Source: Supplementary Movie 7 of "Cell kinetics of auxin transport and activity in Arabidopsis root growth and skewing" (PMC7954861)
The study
The authors switch on synthesis of the plant hormone auxin in chosen cell types of living Arabidopsis roots, using estradiol-inducible YUC1 and TAA1 enzymes, and follow auxin response, growth and root movement.

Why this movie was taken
It follows roots for about a day on a vertically placed confocal microscope. Three panels, one root each: left, pWOX5 line, mock (no estradiol); middle, pWOX5 line with estradiol (E2); right, pSCR line with E2. pWOX5 drives the enzymes in the quiescent centre, pSCR in the endodermis. Green should be DR5:VENUS, an auxin response reporter; grey appears to be transmitted light. Each panel has its own clock in hours: all start at 0.0; the last frame reads 19.8 h (left) and 25.4 h (middle, right). The methods give 10-12 min intervals, automatic tip tracking and image registration, so the field may shift. Scale bars 33 µm.

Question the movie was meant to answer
How does the root meristem move and change direction over time, with and without induced auxin synthesis?

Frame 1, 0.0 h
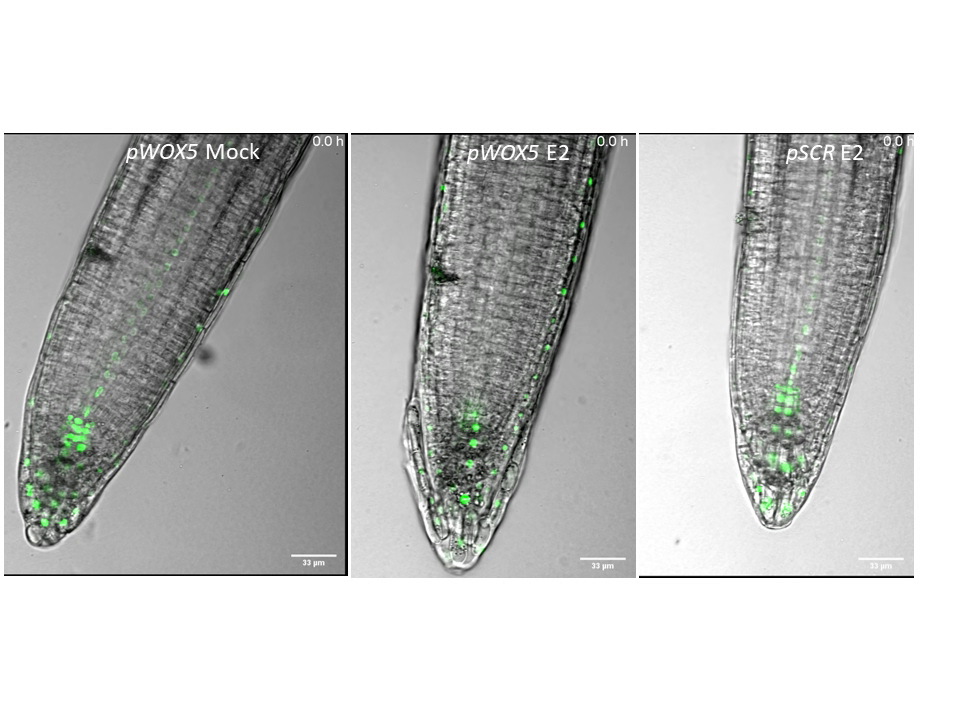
Auxin is already patterned along the normal transport route in all three Arabidopsis root tips, with response strongest around the stem cell niche and in the root cap. From other work, PIN carriers bring auxin tipward through the stele, columella cells redistribute it, and AUX1 and PIN2 carry it back through the lateral root cap and epidermis. There it restrains cell elongation, so a left-right imbalance bends the root. Meristem divisions supply new cells, while elongation further back, probably mostly out of view, pushes the tip forward.

TAA1 and YUC1 convert tryptophan to auxin in two steps, so estradiol should create a new source in the quiescent centre (pWOX5) or endodermis (pSCR). The experiment asks how each source changes growth and steering.

DR5:VENUS marks nuclei near the quiescent centre and in the cap of each root. The mock and pSCR roots also show a file of responding nuclei up the stele, probably xylem precursors. The pWOX5 E2 root shows little stele response but many responding nuclei along its outer layers, especially on one flank, and loosening cap cells. With one root each, and DR5 lagging behind auxin itself, these starting differences cannot yet be credited to induction. The mock root's slant likewise gives only its starting orientation.

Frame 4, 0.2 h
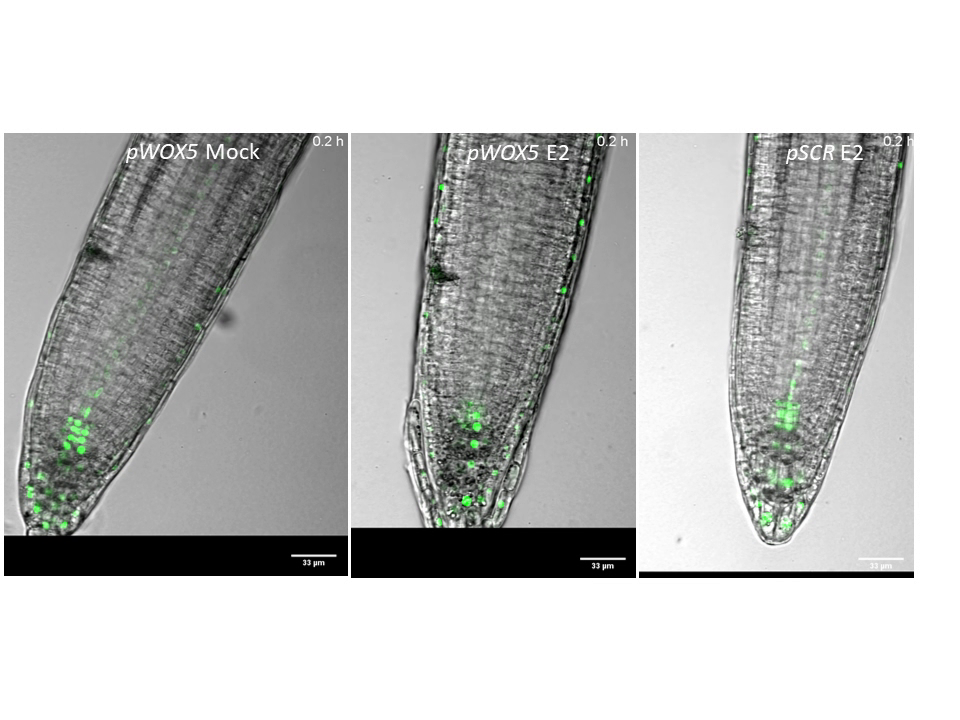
The mock root is growing while its meristem stays essentially unchanged. Its nuclei and the dark spot on its flank hold position because registration follows the root, but debris beside it slips back by about 30 µm along the root axis, so the tip advances at roughly 150–170 µm/h if that debris is fixed in the medium. Such a rate most likely comes from cells elongating behind the meristem and pushing it forward as a unit. The dark spot lies within the tissue, spanning outer cell layers. It is probably a laser-ablated site made as a position mark, as in the study's companion movies, and each root carries one.

The pSCR E2 root moved about 12 µm past a speck, near 60 µm/h, so it may already be growing more slowly, but one interval cannot show that estradiol is the cause. The pWOX5 E2 root lacks a clear landmark; the blank strip hiding the cap is only a registration shift.

None of the roots clearly bends. The DR5:VENUS patterns persist, and the few dimmer nuclei in the stele and along the flanks could simply be leaving focus. Ten-odd minutes is also short for new auxin to register through this transcriptional reporter.

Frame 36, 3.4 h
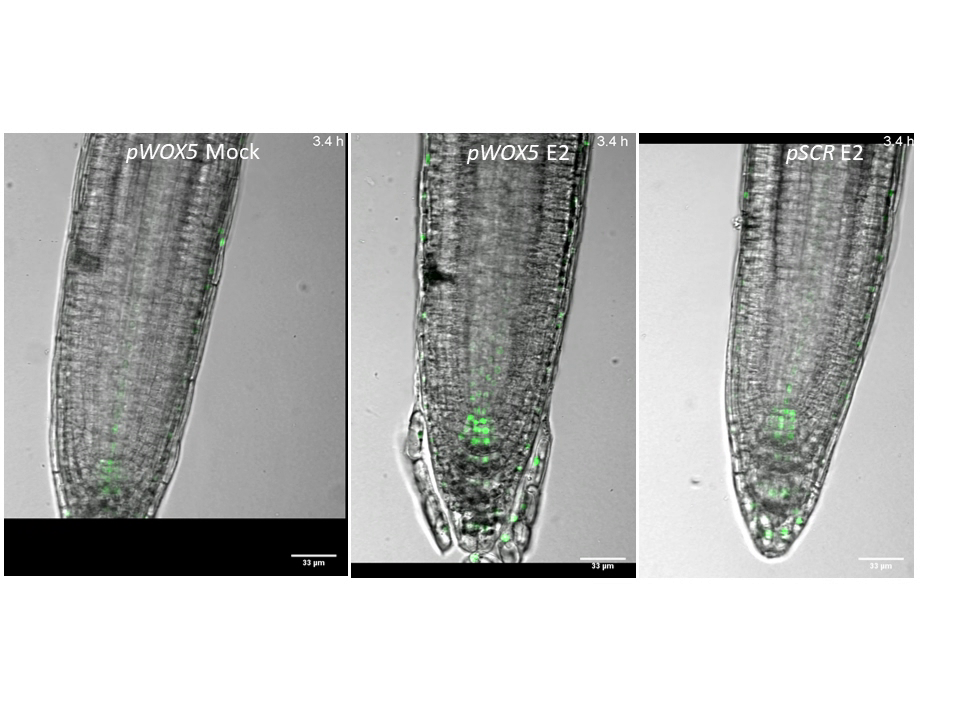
Both estradiol-treated roots are losing speed while the mock root keeps growing and steers. The medium beside the mock root slips back steadily at about 180–210 µm/h. Beside pSCR E2 the slip falls from about 60 to 18 µm/h, and beside pWOX5 E2 from about 130 µm/h at 1.8 h to 45 µm/h. Progressive braking fits rising auxin restraining elongation. In the study's companion Col-0 recording, a root given the auxin NAA slows several-fold over about 4 h while its mock neighbour does not, so the imaging alone is an unlikely cause.

The mock tip swings by roughly 16° toward vertical. Its meristem stays fairly straight, so the curvature probably arises from unequal elongation further back; gravitropism is plausible, but no left-right DR5:VENUS asymmetry supports it here. The pWOX5 E2 root also turns about 6° toward vertical, mostly in the first 2.5 h while it still grows fast. pSCR E2 keeps its direction.

In pWOX5 E2, DR5:VENUS spreads to more niche nuclei within an hour, then to faint stele files. Local auxin synthesis could cause this, but so could focus moving toward the midplane. Its outermost cap layer then peels away, extending detachment already begun. The mock reporter dims as its image softens, so falling auxin is not established.

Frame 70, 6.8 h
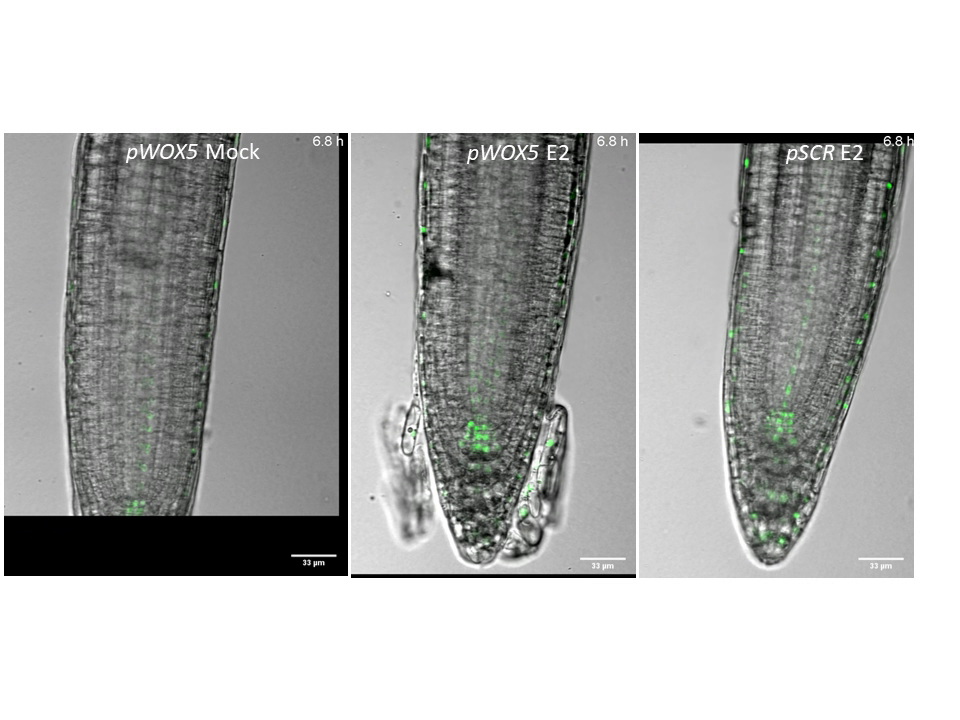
The mock root keeps turning and also rolls about its long axis. After a near pause until about 5 h, its tip swings roughly another 6° toward vertical, while the dark ablated spot crosses from its flank to the middle of its face. Because the spot lies within the tissue it cannot slide, so this is a roll of about 45° or more, perhaps from helical growth further back. In both treated roots the corresponding mark stays on its flank and direction holds, so neither turns nor rolls.

Both treated roots now slow to a crawl: medium slip falls from about 45 to 11 µm/h beside pWOX5 E2 and from about 18 to 11 µm/h beside pSCR E2. In pSCR E2, DR5:VENUS meanwhile rises severalfold in nuclei along both flanks and begins to return in a stele file. Endodermal auxin reaching the outer layers could cause this and restrain elongation evenly, hence no bend, but a focus change may contribute.

The pWOX5 E2 root continues shedding cap cells, exposing a smooth new tip. DR5:VENUS persists in some separating cells. The niche maximum remains, though dimmer than at 3.4 h.

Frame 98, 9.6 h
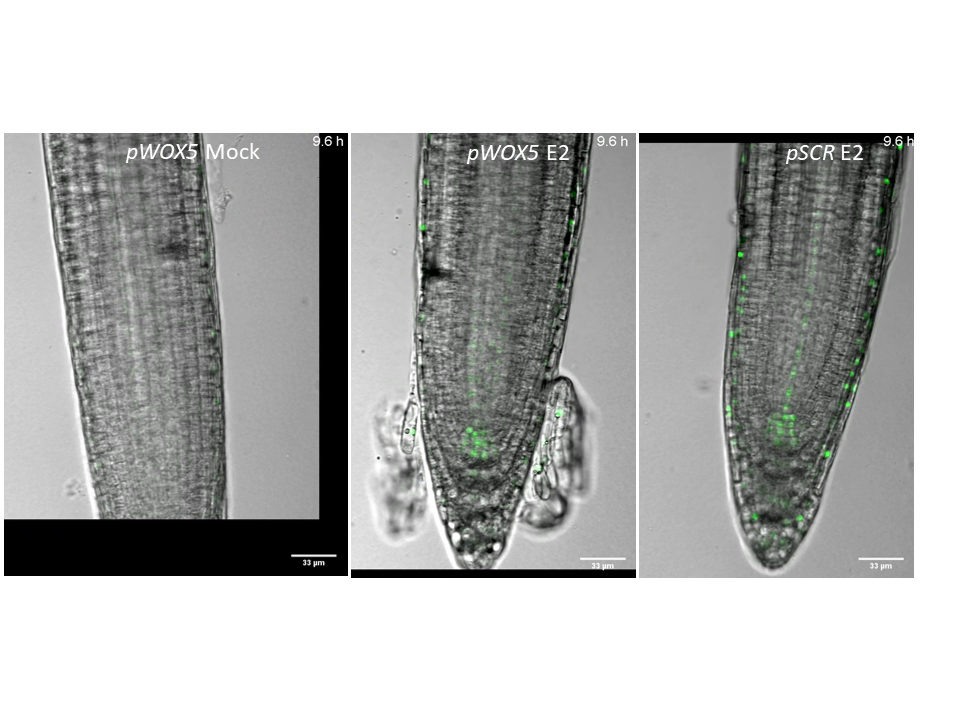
The mock root does not stop at vertical: its tip swings steadily by about another 9° and ends up slanting the opposite way. Simple gravitropic correction therefore no longer suffices, although overshoot remains possible. The ablated spot continues across the face to near the other flank at almost constant height, a further 40° or so of roll that suggests helical growth behind the meristem. Debris beside this root falls back about 200 µm in the last hour, so the root is still growing at roughly 200 µm/h if that debris is fixed in the medium. Its niche has left view, so the missing maximum says nothing about auxin.

In contrast, the medium beside both treated roots slips back only about 25–35 µm in 2.8 h, and their ablated marks stay on their flanks. Restrained elongation would explain slow growth without turning or rolling. In pSCR E2, DR5:VENUS keeps strengthening in flank nuclei and in a stele file, so its response is still building. The pWOX5 niche still responds but has dimmed to about half its 6.8 h level; falling response or drifting focus could explain that. One sheet of shed cap slides back as the tip emerges.

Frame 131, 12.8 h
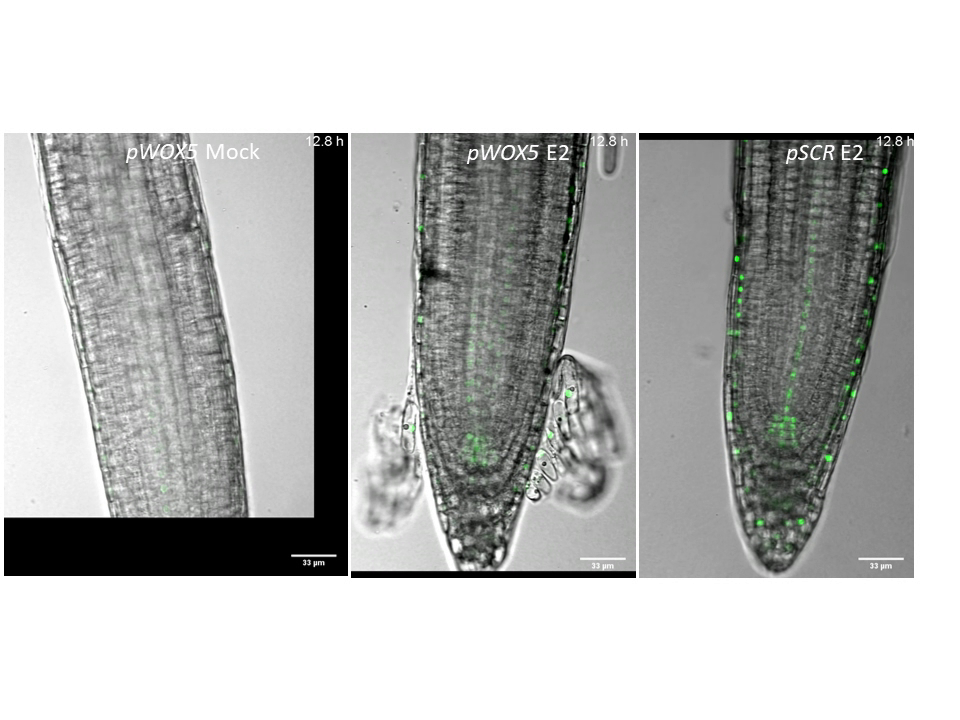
The mock root keeps growing, but its steering comes in bouts. Its axis holds direction until about 11.6 h, then swings roughly another 4° the same way in just over an hour, further past vertical. A bend that pauses and resumes away from vertical weakens the idea of a brief gravitropic overshoot. The ablated spot nears the flank, showing perhaps 20° more roll, so helical growth behind the meristem remains plausible.

Both treated roots hold their direction and creep: the medium slips back about 11 µm/h beside pWOX5 E2 and about 7 µm/h beside pSCR E2, again suggesting strongly restrained elongation. In pSCR E2, DR5:VENUS continues to rise, by about half along the flanks and roughly twofold in the stele file.

In pWOX5 E2, stele nuclei above the niche show slightly more DR5:VENUS, while the niche itself dims further; this opposite shift fits a focus change as well as redistributed response. Its shed cap cells fan apart along one side, so adhesion is now failing between individual cells. A slender, round-ended structure appears beside the upper root; it could be a root hair reaching tipward, or a drifting cap cell.

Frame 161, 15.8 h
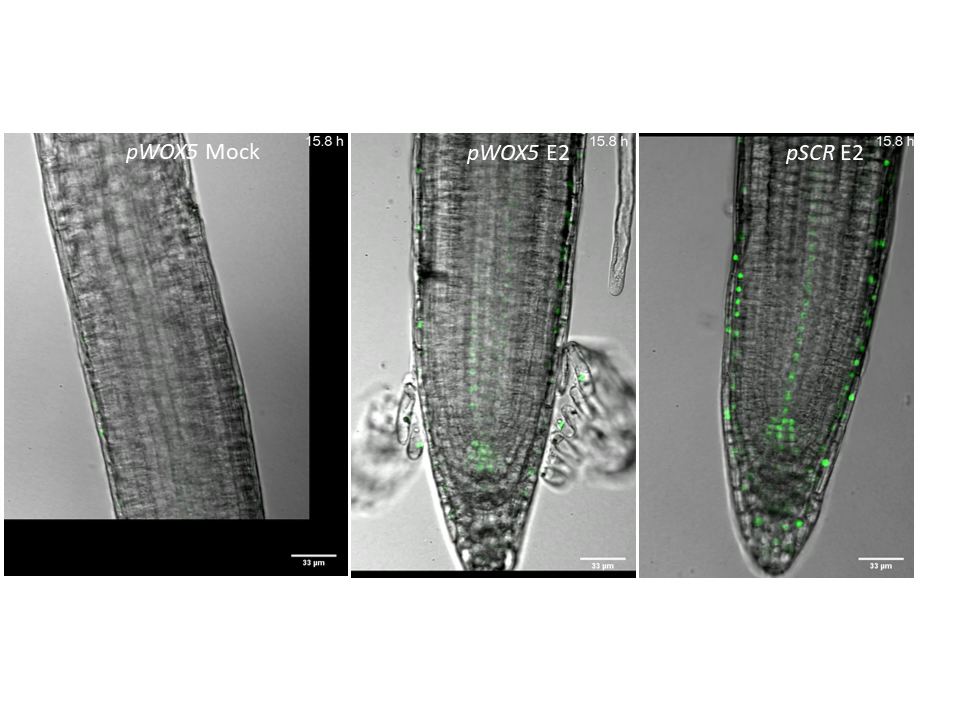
The slender structure beside the pWOX5 E2 root is a root hair: an epidermal cell, presumably rooted out of view, extends about 80–85 µm tipward in 3 h while keeping its width and rounded end. That settles the earlier doubt. Hairs normally form where elongation is ending, so one reaching beside the meristem fits early maturation in a slow root. Auxin is known to enhance hair tip growth (PMC5181580), but this hair alone cannot show that induction is the cause. Its advance past the meristem slows from roughly 35 to 20 µm/h. Meanwhile the root itself moves only about 11 µm/h past the medium, and the shed cap slides back about 15 µm along it.

The mock root still grows fast: debris slips back along its axis at roughly 175 µm/h near 13–14 h, if fixed in the medium. It turns another 3° or so, mostly by 14.5 h. The ablated spot now lies at the flank's profile as a small notch and bump, as expected if the wounded cells have rolled round with the epidermis.

In pSCR E2, direction barely changes and DR5:VENUS still creeps upward in flanks and stele, so its response is sustained.

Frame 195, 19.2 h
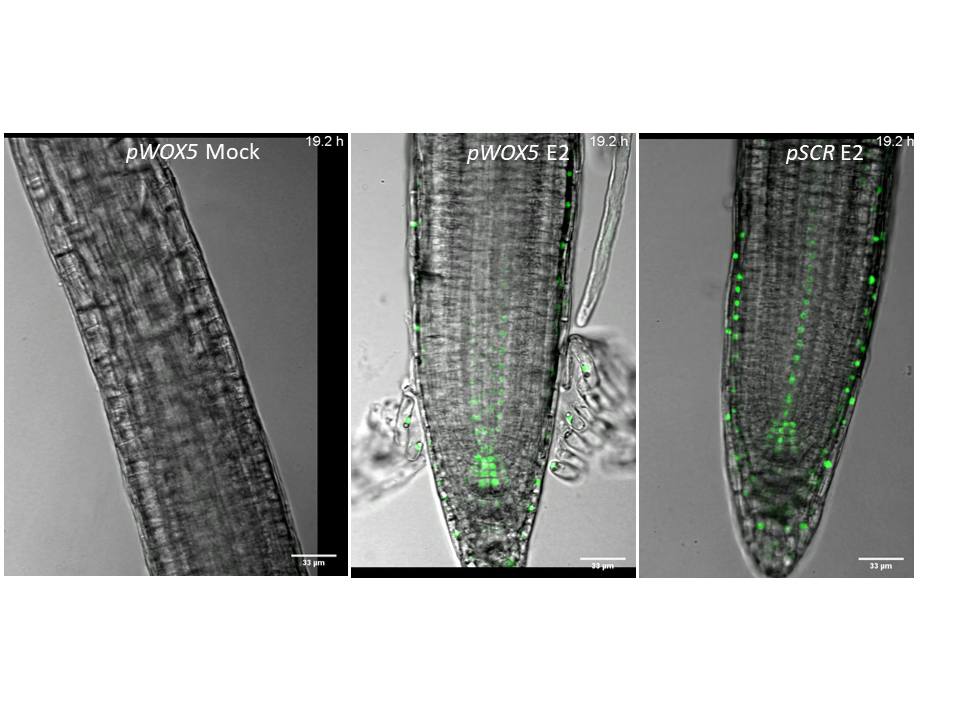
The mock root's cells are now elongating in view. Along its axis, the ablated spot and a DR5:VENUS-marked flank nucleus separate from about 140 to 190 µm between 15.8 and 17.4 h. That tissue therefore stretches by roughly a third, supporting elongation behind the meristem as the engine. Boxier cells shootward also fit the transition to elongation. The tip's direction shifts another 6° or so from vertical, nearly all by 18 h, then holds: another bout, further against simple gravitropic correction.

In pWOX5 E2, DR5:VENUS strengthens severalfold in a compact niche group and also in two stele files, reversing the earlier dimming. Auxin made in the quiescent centre could do this, but sharper cap cells suggest focus contributes. The root hair's advance past the meristem slows nearly to a stop by about 18 h. Because the root creeps forward at about 13 µm/h, a hair rooted in tissue that no longer moves would still be extending slowly. Its existing shaft also swings toward the root; because hairs extend only at the tip, passive displacement is likelier than steering.

In pSCR E2, DR5:VENUS rises by another third or so along flanks and stele, while the medium slips back only about 20 µm, consistent with persistent slow growth under a still-building response.

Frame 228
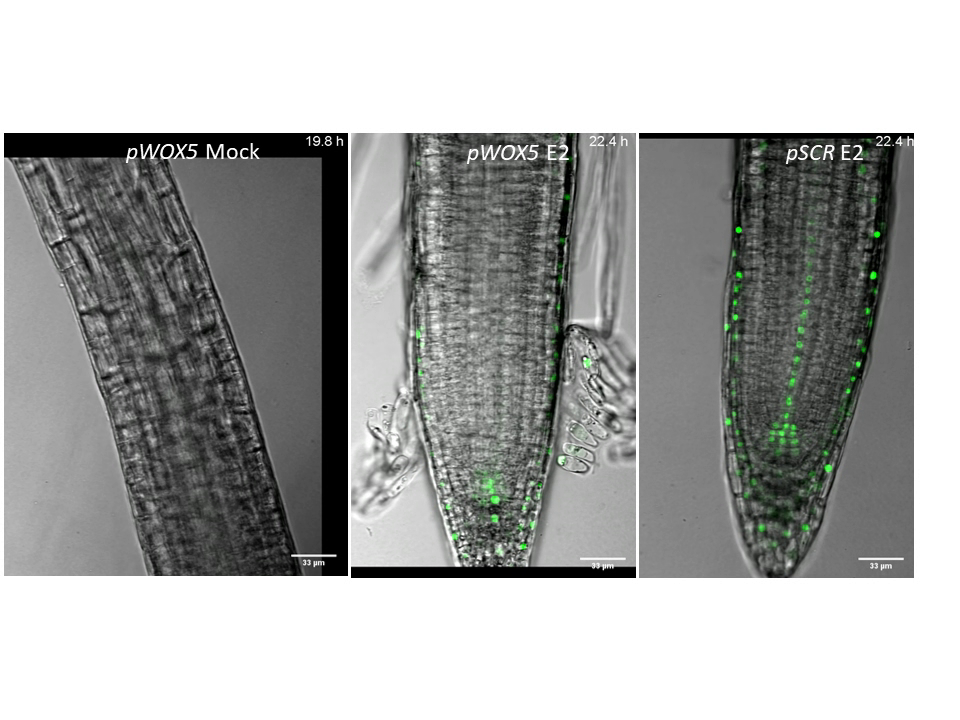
The mock root's last 0.6 h shows longer, more file-like cells shootward, consistent with elongation behind the meristem, and no clear further turn. Its recording ends at 19.8 h, so the stillness afterwards is not growth arrest.

Hair growth around the pWOX5 E2 meristem is now more than one cell's behaviour. A blurred, round-ended process, almost certainly a hair, appears on the opposite flank around 20 h and advances roughly 85–90 µm tipward by 22.4 h, about 40 µm/h. A second hair beside the first reaches tipward at about 35 µm/h, while the first hair's tip now slips back about 30 µm, little less than the medium, so it has nearly stopped growing. Hairs on both sides strengthen the case for differentiation close to a slow tip; auxin promotion is plausible but untested. DR5:VENUS fades from stele files and niche while columella and flank nuclei become clearer, so the optical plane has probably left the midline rather than auxin having fallen.

This root has begun to speed up slightly, to about 16 µm/h. The shed cap hardly shifts along it while the medium passes, so the cap still clings to the root.

The pSCR E2 root holds its direction and nuclear spacing, creeping at about 5 µm/h, with a sustained response.

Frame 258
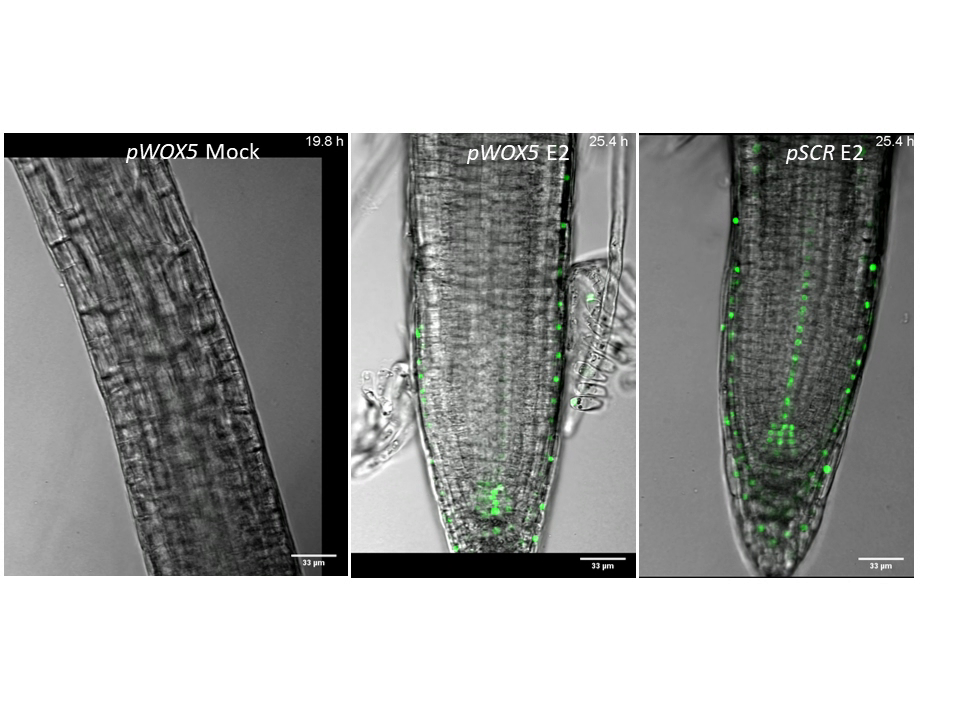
The pWOX5 E2 root is still making hair while its growth partly recovers. The medium now slips back at about 22–25 µm/h, roughly twice the rate of the long slow phase, though still far below the mock root. A narrow hair, probably the newer one beside the first, advances about 75 µm tipward past the shed cap in 3 h, roughly 25 µm/h past the meristem and so faster relative to the medium. The opposite hair remains only as blurred shafts with no clear tip, probably a focus change, since hairs do not shorten.

The shed cap beside the growing hair slides back about 45–50 µm, approaching the medium's own slip, so it has largely let go of the advancing root. Contact with the hair may also displace it.

DR5:VENUS again marks a compact niche group and a faint stele file, and flank nuclei have brightened, so auxin response persists at 25 h.

The pSCR E2 root keeps its direction, its niche and stele response and its nuclear spacing; fewer flank nuclei are bright than at 22.4 h. Only the mock root grew fast throughout and turned repeatedly. Restrained elongation explains both treated roots, but single roots cannot prove induction caused it.

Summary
Meristem divisions supply root cells, and elongation behind the meristem drives the tip forward. Transported auxin patterns the tip and, from other work, restrains elongation, so uneven growth bends the root.

The mock root grew at roughly 150–210 µm/h in measured intervals, if nearby debris was fixed. It swung about 16° by 3.4 h, passed vertical by 9.6 h, and turned about 44° in total by 19.2 h, in bouts and while rolling. Its niche was out of view by 9.6 h; by 17.4–19.8 h, elongating tissue appeared.

Both treated roots braked during the movie. Medium slip fell from about 60 to 11 µm/h by 6.8 h in pSCR E2, then to 5–9 µm/h. In pWOX5 E2 it fell from about 130 µm/h at 1.8 h to 11 µm/h by 6.8 h, then recovered to about 24 µm/h by 25 h. In pSCR E2, DR5:VENUS along flanks and stele rose from 3.4 h to about 20 h; the stele and niche stayed strong to 25.4 h. In pWOX5 E2, niche response spread early, dimmed until about 14 h and strengthened again by 19.2 h, although focus changed. Its cap peeled away, and root hairs reached beside the meristem from 12.8 h.

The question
The movie answers this partly. The mock meristem changed direction repeatedly: compare 0.0, 3.4, 12.8 and 19.2 h, when its slant reverses. It stayed fairly straight, so the bending probably occurred further back, mostly out of view. With estradiol, pWOX5 E2 turned about 6° in the first 3.4 h, while still growing fast, and only about 2° more afterwards; pSCR E2 changed by 2–3° in all. Turning thus faded as growth slowed, consistent with induced auxin restraining elongation on all sides. Companion recordings of Col-0 roots agree: the mock root keeps growing fast, while the root given NAA slows several-fold within about 4 h.

The cause is not established. There is one root per condition, no pSCR mock, the delay between estradiol and the first frame is not given, and DR5:VENUS patterns already differed at 0.0 h. Registration hides true displacement, and the mock niche leaves view, preventing a late comparison of auxin response.

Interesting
First, the mock root rolls as it turns: its dark spot, probably laser-ablated cells inside the tissue, crosses from one flank to the other between 3.4 and 15.8 h. The marks in both treated roots stay on their flanks. Helical cell files behind the meristem could couple roll to skewing. Confidence in the roll is high, in its mechanism low; tracking marked epidermal nuclei in three dimensions would test it.

Second, hairs extend beside the pWOX5 E2 meristem (19.2 and 25.4 h), suggesting that differentiation has moved close to the tip. The hairs are clear, but their link to induced auxin is uncertain. Measure the distance from niche to first hair in many mock and induced roots, with an auxin-signalling inhibitor.

Third, the pWOX5 E2 cap detaches as sheets, then its cells fan apart (3.4–19.2 h). It had begun by 0.0 h, and normal Arabidopsis caps also release their outer layer as an intact sheet. Published work places release at an auxin-response minimum (PMC7154840), so extra auxin need not promote it; slow growth may simply leave shed cells nearby. Time shedding against induction, using cap-identity and wall-enzyme reporters.

